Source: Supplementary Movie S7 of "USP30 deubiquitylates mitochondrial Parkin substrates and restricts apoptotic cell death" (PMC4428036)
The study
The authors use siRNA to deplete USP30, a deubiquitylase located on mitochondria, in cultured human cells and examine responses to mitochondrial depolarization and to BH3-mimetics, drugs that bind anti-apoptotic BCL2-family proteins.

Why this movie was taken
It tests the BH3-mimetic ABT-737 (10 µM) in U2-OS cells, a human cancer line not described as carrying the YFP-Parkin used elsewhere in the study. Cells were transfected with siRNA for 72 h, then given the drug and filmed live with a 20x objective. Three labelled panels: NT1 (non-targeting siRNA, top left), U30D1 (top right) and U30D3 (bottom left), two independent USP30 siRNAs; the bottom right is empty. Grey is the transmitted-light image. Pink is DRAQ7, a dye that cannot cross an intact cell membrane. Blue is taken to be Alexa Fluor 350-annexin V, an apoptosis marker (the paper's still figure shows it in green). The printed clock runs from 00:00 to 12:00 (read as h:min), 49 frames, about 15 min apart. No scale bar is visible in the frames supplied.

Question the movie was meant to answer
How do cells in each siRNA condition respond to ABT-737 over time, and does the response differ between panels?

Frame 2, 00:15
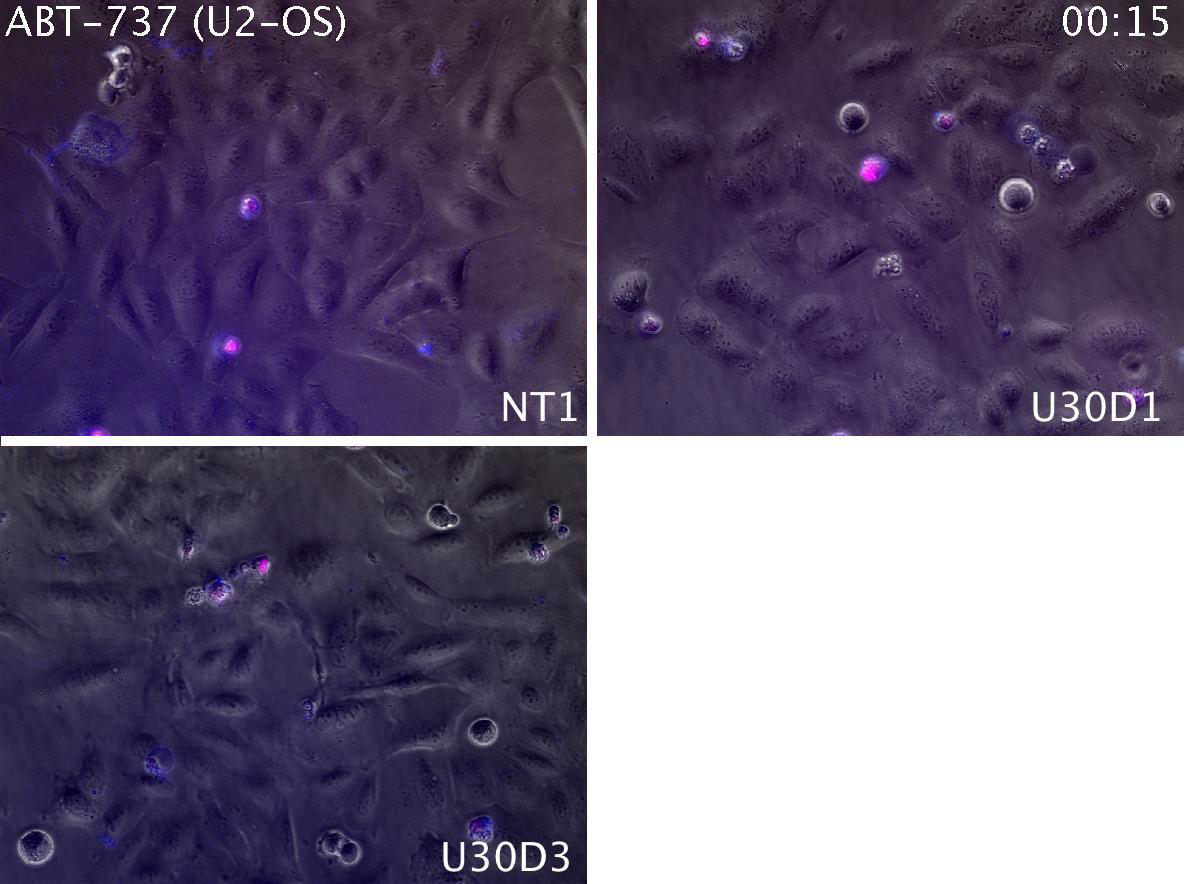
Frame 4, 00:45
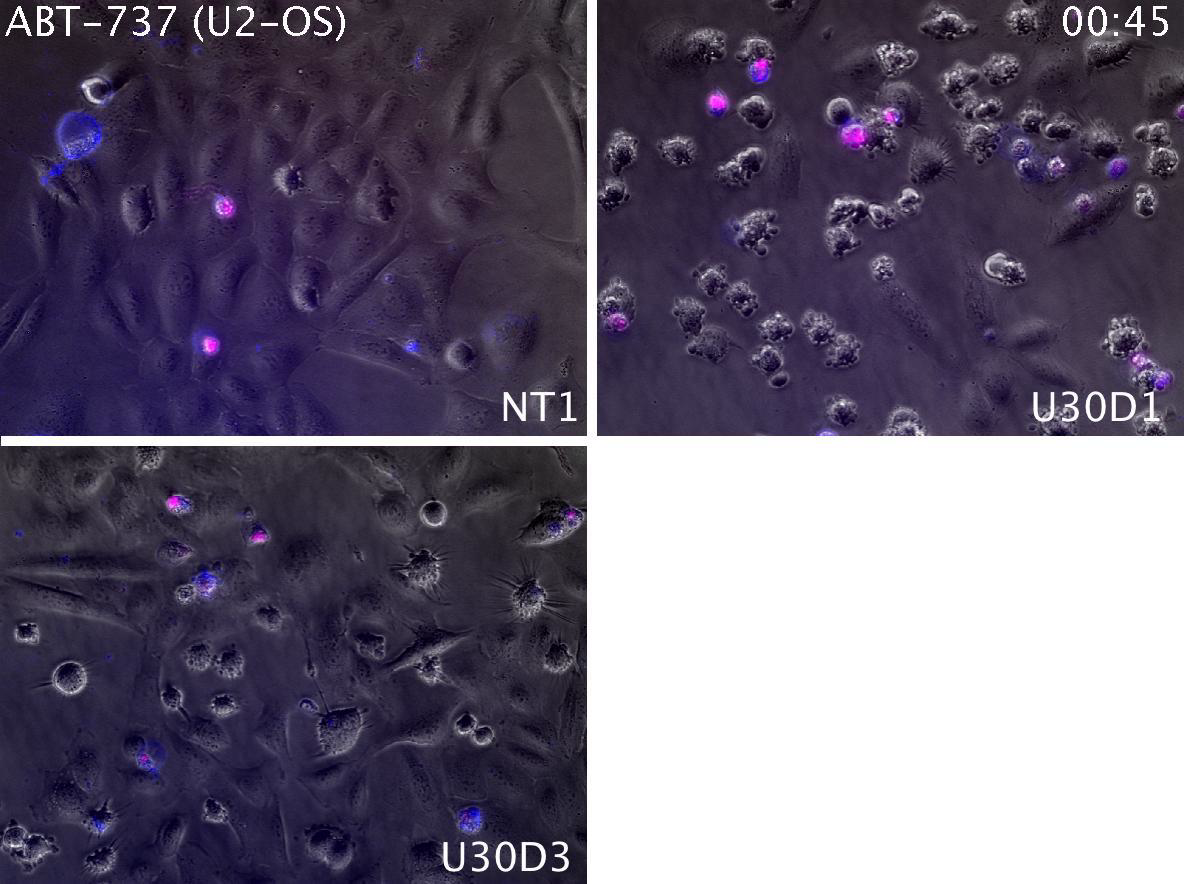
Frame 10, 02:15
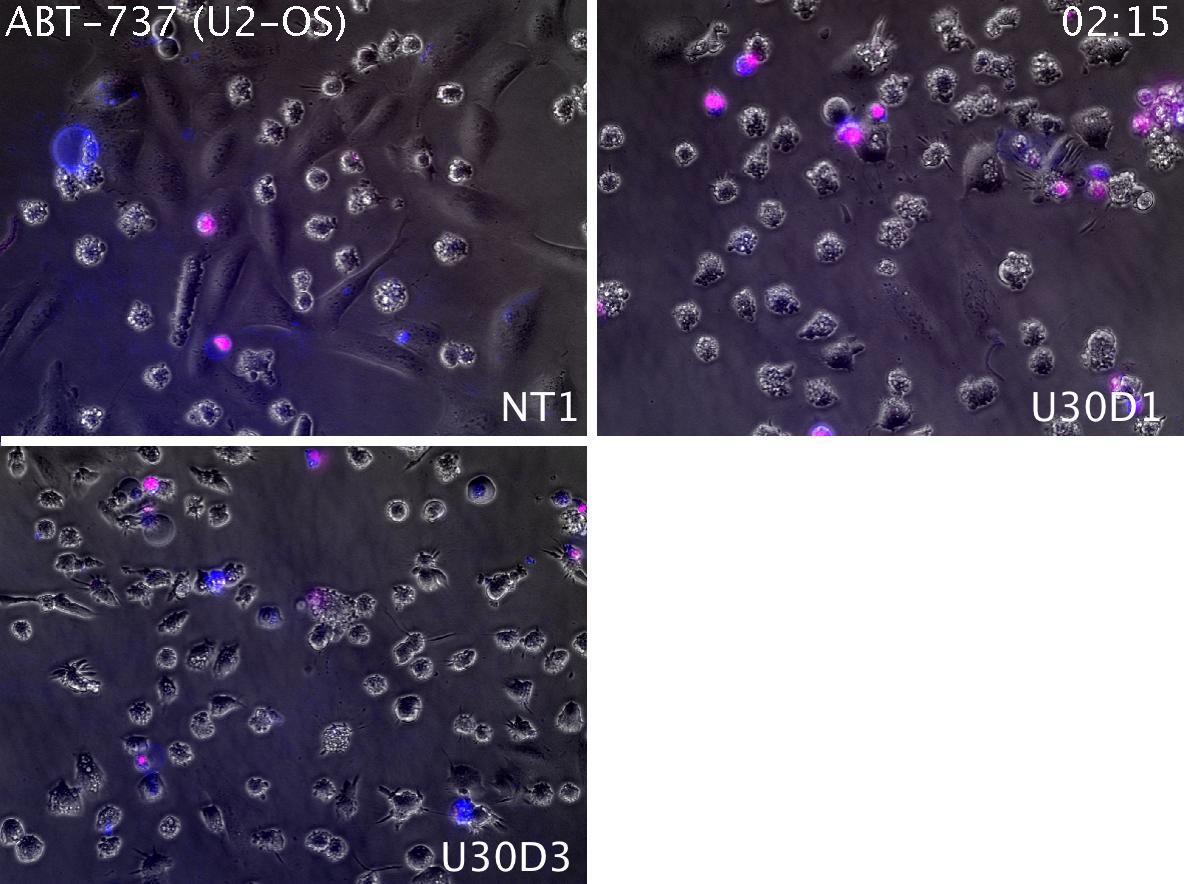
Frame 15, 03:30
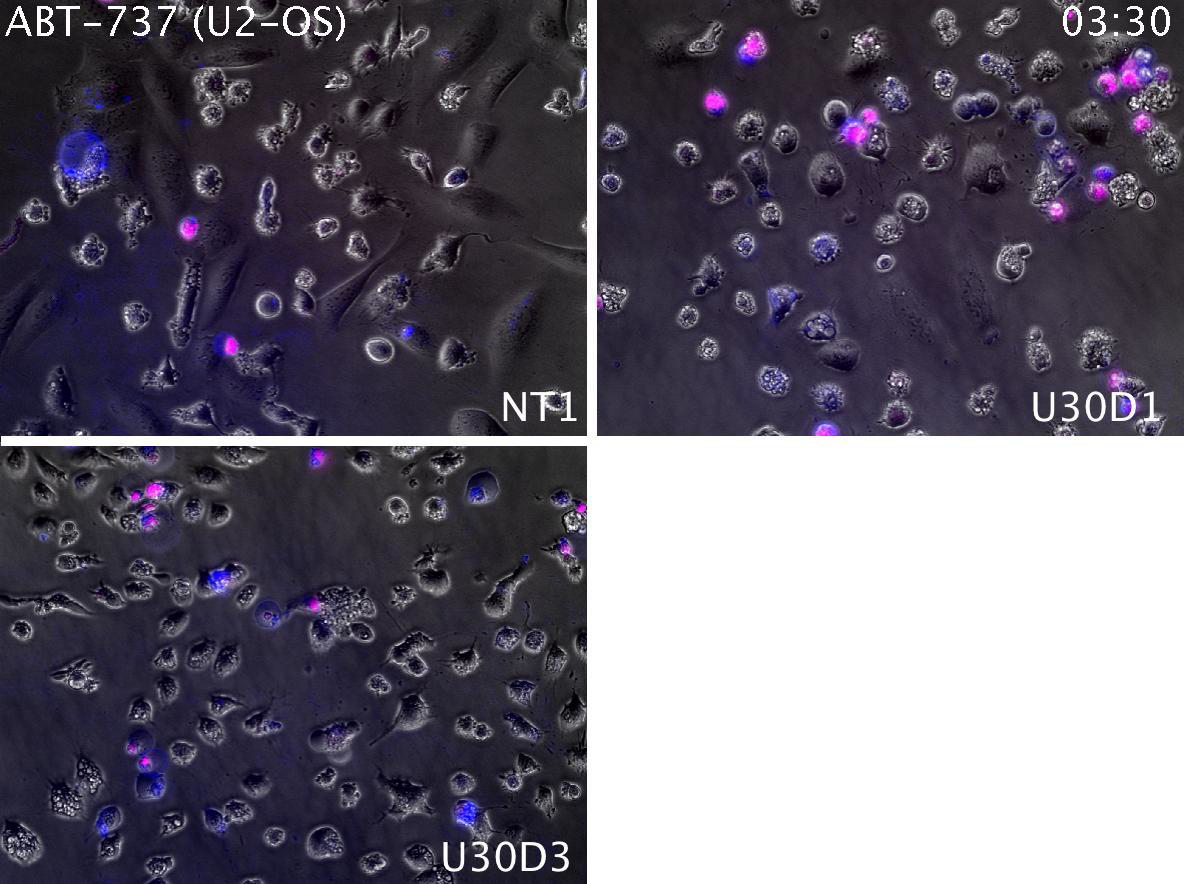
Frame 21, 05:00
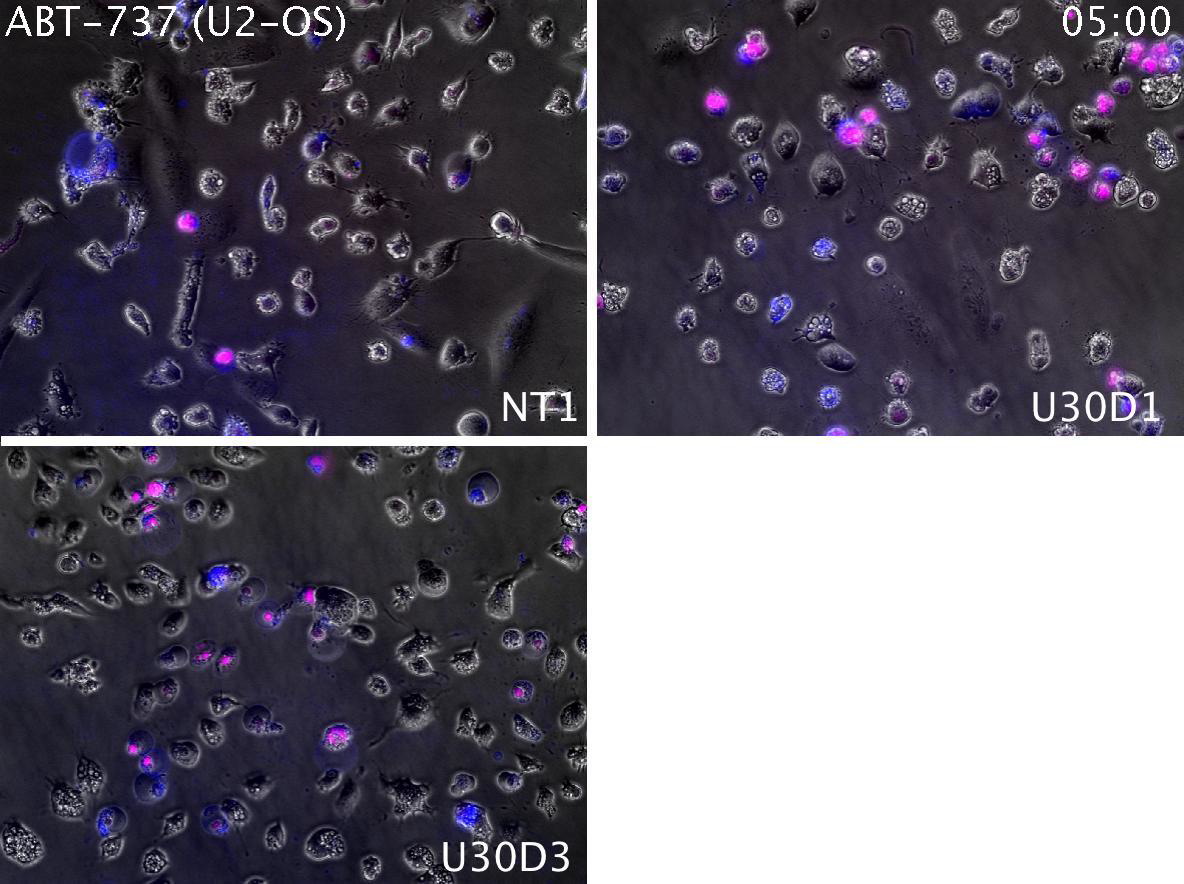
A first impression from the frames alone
USP30 depletion appears to narrow the spread of death times, not only shift the mean. Seen: most cells in U30D1 and U30D3 contract within about an hour, while NT1 cells contract one by one from about 01:00 to 05:00. Later drug addition or imaging could shift NT1 onset but would not by itself stretch its spread. Inference: depletion may remove a source of cell-to-cell variability, so that nearly every cell sits close to the BAX/BAK threshold, for instance by making MCL-1 or BCL-XL variation matter less. A stronger effective stimulus could also compress the times in this way.

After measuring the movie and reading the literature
USP30-depleted cells collapse together; control cells trail behind
In one filmed field per condition of a bone-cancer line given ABT-737, 45 of 50 and 68 of 70 scored USP30-depleted cells had rounded up and blebbed by 1 h 45 min, against 24 of 49 control cells whose remainder trailed on for about four more hours; the simplest but untested cause is a stronger push to die.

What speaks against the finding comes first. DRAQ7 entry is not synchronised: in D3 it spreads over roughly 4 to 9.5 h, so 'death times' is too broad and I speak only of contraction. RPE1 cells depleted of USP30 die gradually over many hours, and the MCF7 control hardly dies, so none of three other movies clearly repeats it. D1 keeps two flat cells for most of the movie; adding them makes its total variance no smaller than control. No dose titration, MCL1-only knockdown or rescue exists, so the mechanism is untested.

What is seen is this. ABT-737 frees BAX and BAK from some inhibitors but not MCL1, and the first visible sign is a flat cell contracting into a blebbing body. By 1.75 h this had happened in 24 of 49 scored control cells, 45 of 50 D1 cells and 68 of 70 D3 cells. The middle half of control cells spans 3 h; that of each depleted panel spans 0.5 h, and the bootstrap intervals do not overlap. Untracked texture area agrees. Late and early control cells are intermixed, so one late region does not explain the tail. The misplaced frame 40 lies outside the window.

The first reader's 'one by one' is wrong: half of the controls go early and the rest trail to about 6 h. Depletion looks like loss of that slow half. D3 is narrower even on a log scale. D1 is borderline there (p=0.10 with the eye-corrected control), so for D1 a simple speeding-up remains possible.

The ordinary explanation, about 0.65, is a stronger effective stimulus. BAK is raised in U2-OS, and MCL1 bands look weaker by eye. Neither is sufficient on what is shown: D1 is fastest with the milder MCL1 loss, and in RPE1 removing BAK hardly blunts the USP30 effect while removing BAX does (Fig 4E). The nearest published pattern is HeLa cells, where raising TRAIL lowers both mean and spread of death time (PMC5785974); engineered primed cells die synchronously on ABT-737 (PMC4740867).

The paper reports sensitisation as fractions at fixed times (Figs 4, 5D, methods). I found no timing distribution in the passages and figures opened. What remains is an unplotted feature of one published movie, one field per condition, of a known kind. A titration of ABT-737 in control cells would decide whether stimulus strength is enough.

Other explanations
1. Depletion removes a specific source of cell-to-cell variability. About 0.1. For: D3 is narrower on log times; two siRNAs agree for the bulk. Against: not seen in RPE1; D1 log-scale is borderline and fails when the two flat cells are added; BAK and MCL1 levels shift in the same cells; no single-cell protein measurement.
2. Proportional time compression, same relative width. About 0.12. For: D1 log p=0.10 and overlapping IQR/median intervals. Against: D3 p=2e-5; D1 p=0.010 after dropping four drift-in tracks.
3. Drug arrival, imaging delay, density or field effects. About 0.1. For: one field each; weak vertical tilt in NT1, p=0.03. Against: delay does not widen a distribution; early and late cells intermix (Moran p=0.40); the DRAQ7 counts over several fields, n=3 experiments (Fig 5D), agree in direction of sensitivity, though they do not test spread.
4. Off-target MCL1 loss, unequal between oligos: a form of the best explanation, not excluded. Against as sole cause: D1 is fastest with milder visible loss.
5. Scoring, splice or display artefact. Below 0.05. Texture area, automatic onsets and eye-corrected onsets agree.

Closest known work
PMC4428036 (source; opened in part): same movie and sensitisation; gives fixed-time fractions, not spread.
NEAREST FOR THE IDEA: PMC5785974 (opened in part): HeLa time-to-death distributions; mean and spread fall as TRAIL dose rises, with a few late outliers. Same statistic and shape; differs in stimulus and ties variability to mitochondrial content.
PMC4740867 (opened in part): ABT-737 kills tBID/BCL-xL mito-primed cells rapidly and synchronously. Same drug and idea; differs by engineered priming, no USP30.
PMC4941292 (abstract opening only): MARCH5 inhibition abrogates MCL1-dependent ABT-737 resistance via NOXA.
PMC2901261 (abstract opening only): ABT-737 kills renal carcinoma cells once MCL1 or A1 is targeted by RNAi.
LEFT AS NEW: only that, in this one U2-OS movie, USP30 siRNA goes with loss of the slow half of contraction times.

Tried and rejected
First watershed segmentation merged neighbours (42 NT1, 39 D1, 66 D3), replaced by texture peaks with back-tracking; same direction. Early-wave SDs (0.31, 0.33, 0.30 h) rejected as evidence of equal synchrony, because cutting at frame 8 largely fixes them. NT1 hazard (0.68/h at frames 5-6, 0.22 at 9-12, 0.34 at 13-16, 0.58 at 17-20) suggests early-plus-late, but the late counts are small, so two distinct populations are not claimed. Single late region tested, not supported. DRAQ7 did not reproduce the narrowing. Worst-case D1 with the two flat cells fails the variance test. S8 widths not fitted.

